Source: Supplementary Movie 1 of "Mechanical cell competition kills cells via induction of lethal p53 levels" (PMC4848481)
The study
The authors grow MDCK dog kidney epithelial cells in which the polarity gene scribble can be silenced by a tetracycline-inducible shRNA (scribKD), alone or mixed with wild-type MDCK cells, and study how the two populations affect each other.

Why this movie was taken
It is the basic comparison of a mixed and a pure culture. Left panel: unlabelled wild-type cells with GFP-labelled scribKD cells. Right panel: unlabelled scribKD cells with GFP-labelled scribKD cells. Green is a nuclear GFP marker that only identifies the labelled scribKD cells; it is not an activity reporter. Grey is transmitted light and shows all cells. Labelled cells are normally the minority (about 1:10 at plating). Live imaging with a 10x air objective at 37 °C; by the methods, it starts roughly a day after plating, with tetracycline already added. The printed clock runs from 0 to 52 hours over 27 frames, about 2 h apart. No scale bar is visible in the frames supplied.

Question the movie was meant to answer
How do the number, arrangement and appearance of the GFP-labelled scribKD cells change over time in each of the two cultures?

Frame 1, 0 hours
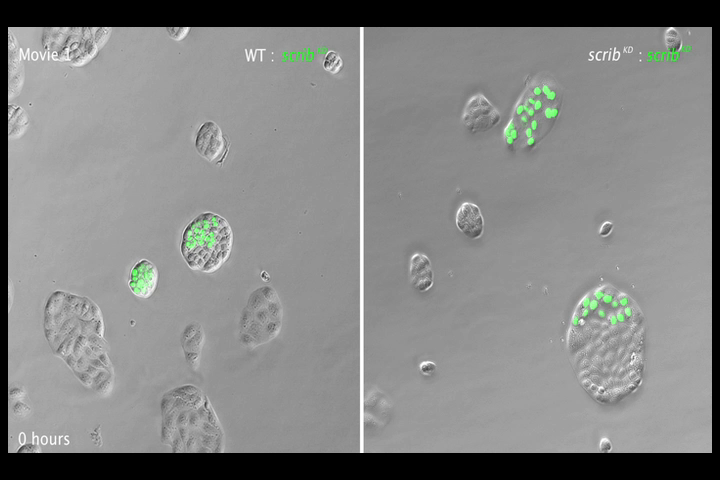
MDCK cells are kidney epithelial cells that stick to one another through E-cadherin junctions and grow as flat islands, spreading and dividing until the islands merge, after which crowding normally slows division and drives extrusion of surplus cells. Scribble is a basolateral scaffold protein that helps set apical-basal polarity and stabilise junctions. The experiment asks whether cells silenced for Scribble fare differently beside wild-type neighbours than beside their own kind. The unlabelled neighbours' genotype is the variable, and each GFP nucleus marks one labelled scribKD cell.

Both cultures are still far from confluent, with separate islands and much free substrate, so most cells do not yet meet other colonies. Labelled cells already sit in coherent groups, probably because daughters stay attached, though cells could also have been plated as clumps. In the wild-type mix, about twenty scribKD cells form a tight patch bordered by unlabelled cells, and a small neighbouring island looks largely labelled. In the pure culture, about a dozen cap one end of a large island, and another island looks mostly labelled, with more widely spaced nuclei. The tighter packing beside wild-type cells could be an early effect of contact, as silencing is already under way, but with so few islands it could equally reflect colony size or history.

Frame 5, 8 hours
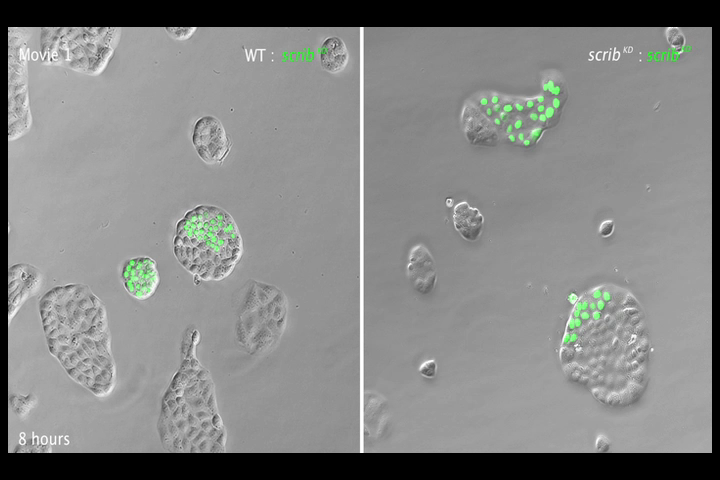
Both cultures are still in the expansion phase, and scribKD cells beside wild-type neighbours show no sign of being lost. Their patch gains several nuclei and lengthens across an island that is itself growing, and the small labelled island also adds nuclei, so division is outpacing any death. That island stays tightly packed with few, if any, wild-type cells visible, which weakens contact as the explanation for tight packing.

In the pure culture, the labelled island meets an unlabelled scribKD island and fuses with it by 4 hours, probably by forming E-cadherin junctions. The labelled cells spread into the joined island and increase in number, but hardly mix with their new neighbours. In the large island, the labelled cap shifts to one flank with little change in number, suggesting collective rotation or flow. One labelled cell rounds up at the margin by 4 hours and remains so at 8, longer than mitosis usually lasts, so it is probably dying or detaching.

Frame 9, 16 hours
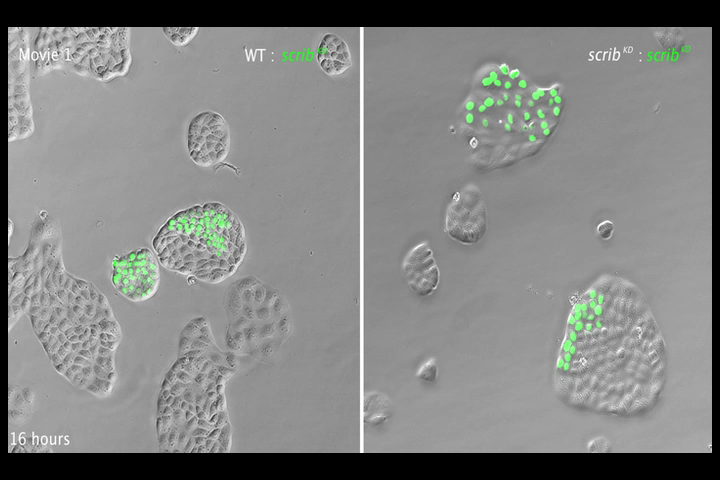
Both cultures are still expanding, and scribKD cells are gaining numbers beside wild-type cells as well as beside their own kind. In the wild-type mix, the labelled patch adds nuclei and extends along one side of its island while staying coherent, and the small labelled island also grows. By 16 hours the wild-type edge of the mixed island has drawn out to a point that meets or nearly meets it, so these scribKD cells may be gaining a new wild-type border.

In the pure culture, the fused island fills in its waist and becomes compact, as expected when junctional adhesion and cortical tension pull the sheet together. Its unlabelled sector and labelled lobe turn in the same direction, supporting collective rotation. In the large island, labelled cells increase and line the free edge. The rounded cell there loses its GFP by 14 hours and leaves debris, confirming death. Two labelled cells on the fused island's margin round up at 16 hours, either dividing or dying.

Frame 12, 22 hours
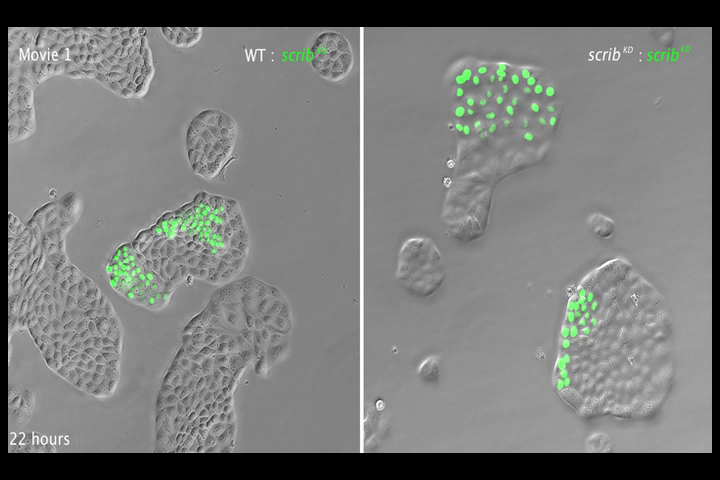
Separate colonies are now merging, and the small, mostly labelled scribKD island gains its first broad border with wild-type cells. It touches the mixed island's pointed edge until about 18 hours, joins it by 20, and by 22 forms one end of a continuous sheet, probably through new E-cadherin junctions. Its scribKD cells gather toward the far end, with a trail along one margin, and unlabelled cells fill the space between them and the original patch. Wild-type cells may be advancing and pushing them, but rotation or flow during fusion could do the same. Neither group is visibly shrinking, so contact has not yet caused net loss.

The fused pure-culture island bridges to an unlabelled scribKD colony by 18 hours and the neck thickens, yet its labelled cells stay widely spaced, showing that fusion alone need not compact them. The two cells rounded at 16 hours are no longer rounded at 18 as the edge respreads, which favours division or brief retraction over death. Labelled cells in the large island still line its edge.

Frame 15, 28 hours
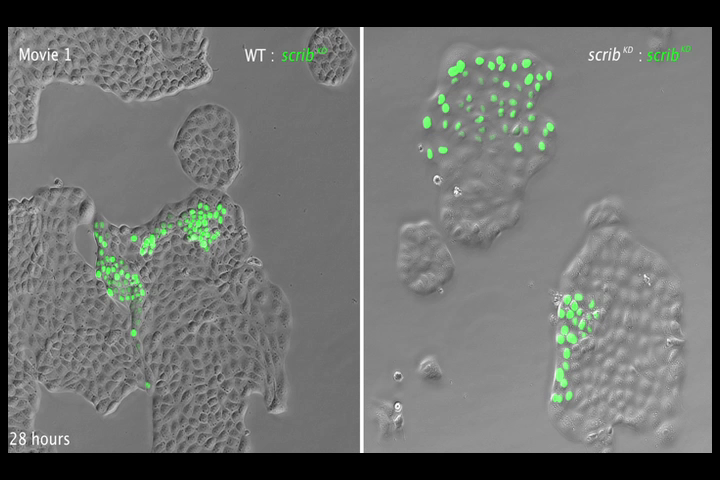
Wild-type colonies now close around the scribKD cells, turning a partly free island into an enclosed strip. ScribKD cells at the lower end of the lobe reach out first, touching the wild-type sheet below by 24 hours and stretching into a thin file by 26. Between 26 and 28 the wild-type sheets on either side fill most of the gap, leaving the lobe as a wedge with a few stragglers along the seam. The original patch condenses, and its trailing end thins to a few cells leading to a tight cluster. Advancing wild-type sheets are probably compressing them, though the file began before the gap closed, so the scribKD cells' own migration contributes. There is no clear net loss yet.

In the pure culture, the fused island's neck fills out while labelled cells increase and stay widely spaced. The large island absorbs a small colony, and its labelled cells still line the edge. These islands keep much free margin, so confinement is not matched between cultures.

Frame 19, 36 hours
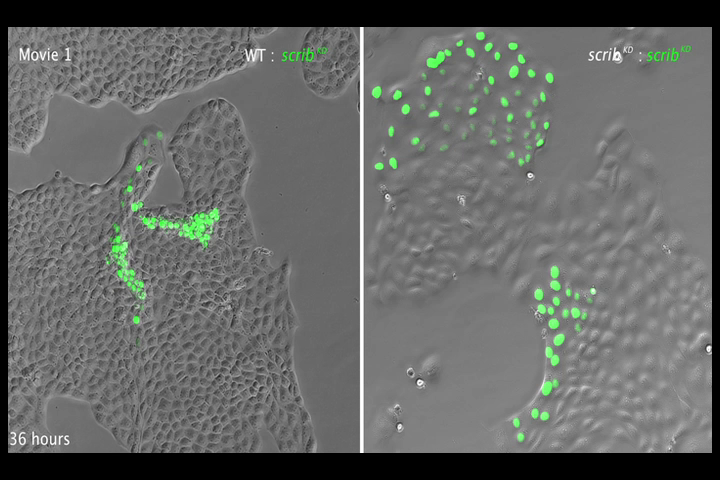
Wild-type cells are now squeezing the enclosed scribKD cells into narrow cords. The wild-type sheet closes the gap beside the lobe by about 32 hours, and the lobe thins from a wedge to a dense strip. The original patch's trail also draws into a compact file, still joined to its end cluster. From 32 hours a few labelled cells from the lobe's upper end travel with unlabelled cells in a finger that pushes into free space. A labelled cell lies at its tip, almost touching the neighbouring island by 36, and those behind it string out between unlabelled cells on both sides. The spacing along the finger shows that scribKD cells need not clump where the sheet is extending, but because wild-type cells make up much of it, it is not a test of scribKD cells on open ground. Wild-type pressure remains the likely cause of compaction elsewhere. Nuclei overlap too much to count, so loss remains unproven; the leading cell on the seam migrates toward the field edge and probably leaves.

In the pure culture, the upper island absorbs the small colony by 32 hours and joins the large island by 34. Most labelled cells stay widely spaced, with only modest bunching at one margin, though both groups still have free edges.

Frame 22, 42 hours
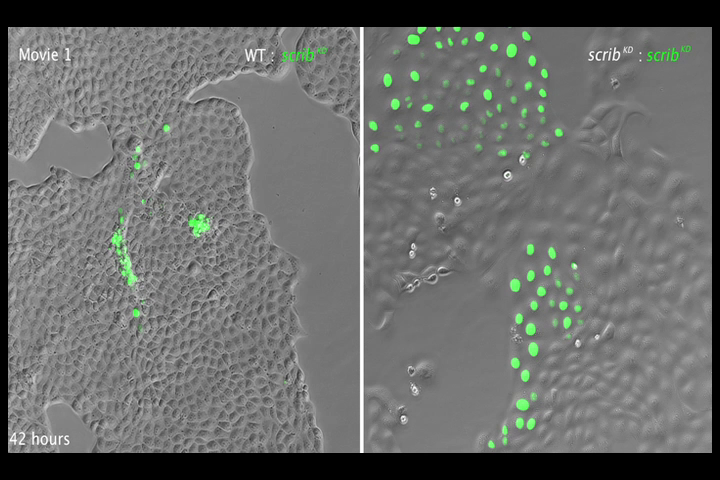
ScribKD cells enclosed by wild-type cells are now being lost, settling the question left open at 36 hours. Between 36 and 40 hours the end cluster shrinks slightly and the file breaks into separate clumps with granular debris between them, while the nearby gap narrows. Then, within one two-hour step, the file's GFP almost vanishes and the end cluster falls to less than half its area, leaving a rounded knot and granules along the old path. A lone labelled nucleus beyond the end of the cord keeps its size and brightness, so the drop is not an imaging change. Retraction into the knot should have enlarged it, so death or extrusion is more likely; mechanical crowding is a probable trigger, and the sudden, simultaneous loss suggests that cells already loosened from the sheet detached together. The vertical cord thins by about a third in the same step, and wild-type cells cover the vacated ground.

In the pure culture, the lower labelled group rises from about two dozen cells to about thirty and advances into free space, while the upper group's bunched margin loosens. Rounded bodies and debris suggest that some cells die here too, but without a comparable collapse of labelled cells. Open margins remain, so genotype and confinement are still not fully separated.

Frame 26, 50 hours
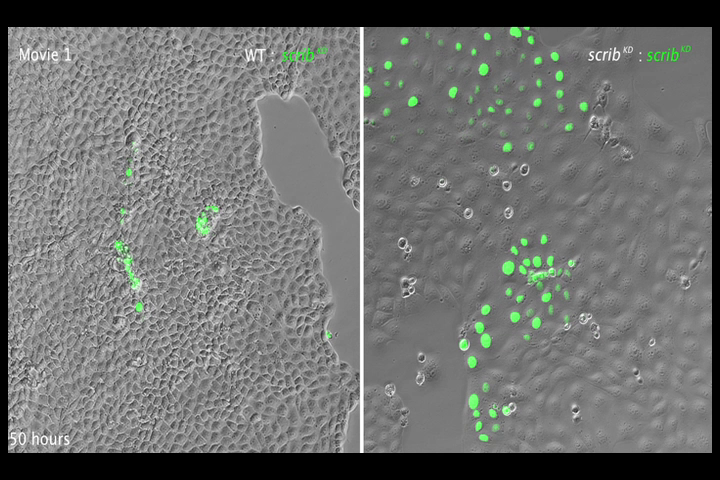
Wild-type cells keep closing and packing the sheet around the scribKD cells, and the slow loss continues. The gap beside the cord seals by 48 hours, and surrounding wild-type cells become smaller and denser. The cord's upper part frays into scattered nuclei, leaving a short lower strand. The knot keeps most of its area until 48 hours but hollows into a ring, then becomes a smaller, granular crescent by 50, as if its core has died or detached, though nuclei shifting out of focus could contribute. A granular GFP-positive body that appears on the wild-type sheet's free margin at 44 hours is probably shed labelled material. Wild-type cells probably crowd scribKD cells into death or extrusion.

In the pure culture, the lower labelled group instead grows from about thirty toward forty. Small paired nuclei at 48 and 50 hours suggest division. Unlabelled scribKD cells now cover most of the ground around its upper part, yet nuclei there are not squeezed into a cord. Being surrounded is therefore not enough, though these neighbours are far less crowded than the wild-type sheet. Death occurs here too: rounded labelled bodies persist within the lower group, and GFP-positive clumps appear, one over the upper group at 48 hours that is gone at 50, and a streak over the lower group at 50. The intact nuclei around them and their sudden appearance suggest shed cells lying on the sheet, not collapse of the group.

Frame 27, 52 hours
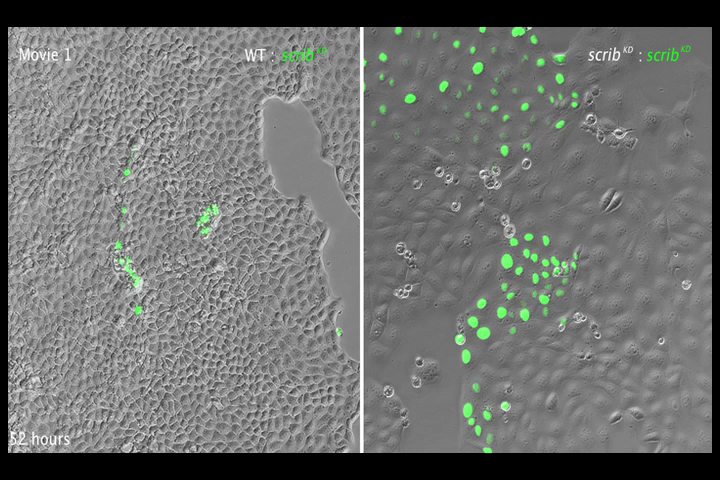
ScribKD cells enclosed by wild-type cells are now breaking up where they sit. The knot's GFP, a fairly solid crescent at 50 hours, is a cluster of separate specks, and the lower cord is more granular and broken, with refractile debris beside it. Fragmenting nuclei fit apoptosis, probably triggered by crowding, though the movie carries no death marker. Wild-type cells keep narrowing the remaining gap, and few intact labelled nuclei remain; the clearest is the lone cell just beyond the cord, which has kept a smooth, bright nucleus although it too is enclosed. Enclosure therefore does not kill every cell within this time.

In the pure culture, the lower labelled group holds its number. The streak of GFP-positive debris is gone from its centre, leaving intact nuclei there, while small nuclei and a few rounded bodies bunch at its inner flank, so local crowding occurs without collapse. A pair of elongated, refractile cells lying side by side among the unlabelled scribKD neighbours has probably just divided, whereas the many rounded bodies that stay put from earlier hours are more likely dead or extruded. Scribble loss alone therefore does not eliminate the labelled population over 52 hours; a dense wild-type surround probably does, but density and neighbour genotype remain coupled here.

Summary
MDCK cells grow as adherent islands that divide, migrate and fuse until crowding limits them. Silencing Scribble, a basolateral polarity scaffold, did not initially stop this: from 0 to about 28 hours, labelled scribKD cells multiplied in both cultures, even in a patch bordered by wild-type cells from the start. Their fates then diverged. Between 16 and 28 hours wild-type colonies merged around the scribKD cells, and by 36 hours these had become dense cords and clusters, probably compressed by the advancing sheet, although a few were carried out, or migrated, in a mixed finger with unlabelled cells. Between 40 and 42 hours about half of the remaining labelled nuclear area disappeared in one step, leaving a knot and a broken cord, which fragmented by 52 hours while wild-type cells occupied the ground. In the pure culture, scribKD islands also fused, yet labelled cells stayed mostly widely spaced; the lower group grew from about a dozen to roughly forty despite scattered death. Crowding-triggered death or extrusion best explains the loss. In other MDCK work, scribKD cells die at lower local density than wild-type cells do, and modelling finds mechanical competition sufficient to explain their elimination (PMC8137148).

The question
Beside wild-type cells, labelled scribKD cells first increase as coherent groups (0–28 hours), then compact into cords and a cluster (28–40 hours), drop sharply (40–42 hours) and dwindle to a few nuclei and specks (42–52 hours). Among scribKD neighbours they increase, spread and mostly keep intact nuclei; the 42- and 52-hour frames show the contrast best. The movie answers the descriptive question clearly for these fields, though overlapping nuclei and the upper pure-culture group leaving the field prevent exact counts. It only partly answers why: wild-type identity, local density and confinement change together, no death marker is present, and each culture is represented by one field. Companion movies of the study help. A scribKD clone that wild-type cells merely touch on one side keeps growing while a surrounded one in the same field dwindles, and a surrounded scribKD clone lacking p53 is compacted but survives, which points to a p53-dependent response after enclosure.

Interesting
First, near-confluent unlabelled scribKD cells at 52 hours are larger and flatter than the tightly packed wild-type sheet, with roughly twice the spacing. They probably tolerate less crowding, as their density-dependent death in other work suggests (PMC8137148), though focus and starting density differ here. Compressing pure scribKD sheets on pre-stretched membranes to wild-type density would show whether crowding alone is enough without wild-type contact.

Second, the original patch touches wild-type cells from 0 hours yet expands until about 28, so contact alone does not cause rapid elimination. The delay is clear; whether it reflects a density threshold or gradual Scribble depletion is not, since the protein falls progressively when imaging starts a day after induction (PMC8137148). Pre-silencing before mixing, at controlled densities, with Scribble blots and caspase imaging, would separate these.

Third, scribKD cells begin forming a file before the gap closes (24–26 hours), so compaction may combine their own migration with wild-type pushing or attraction. In companion movies, a wild-type colony that meets scribKD cells stretches toward them from the contact point while its far end stays put, which favours directed wild-type advance. Here confidence is low, because rotation and fusion happen at the same time. Cell tracking, traction microscopy and selective inhibition of motility in either population could distinguish them.

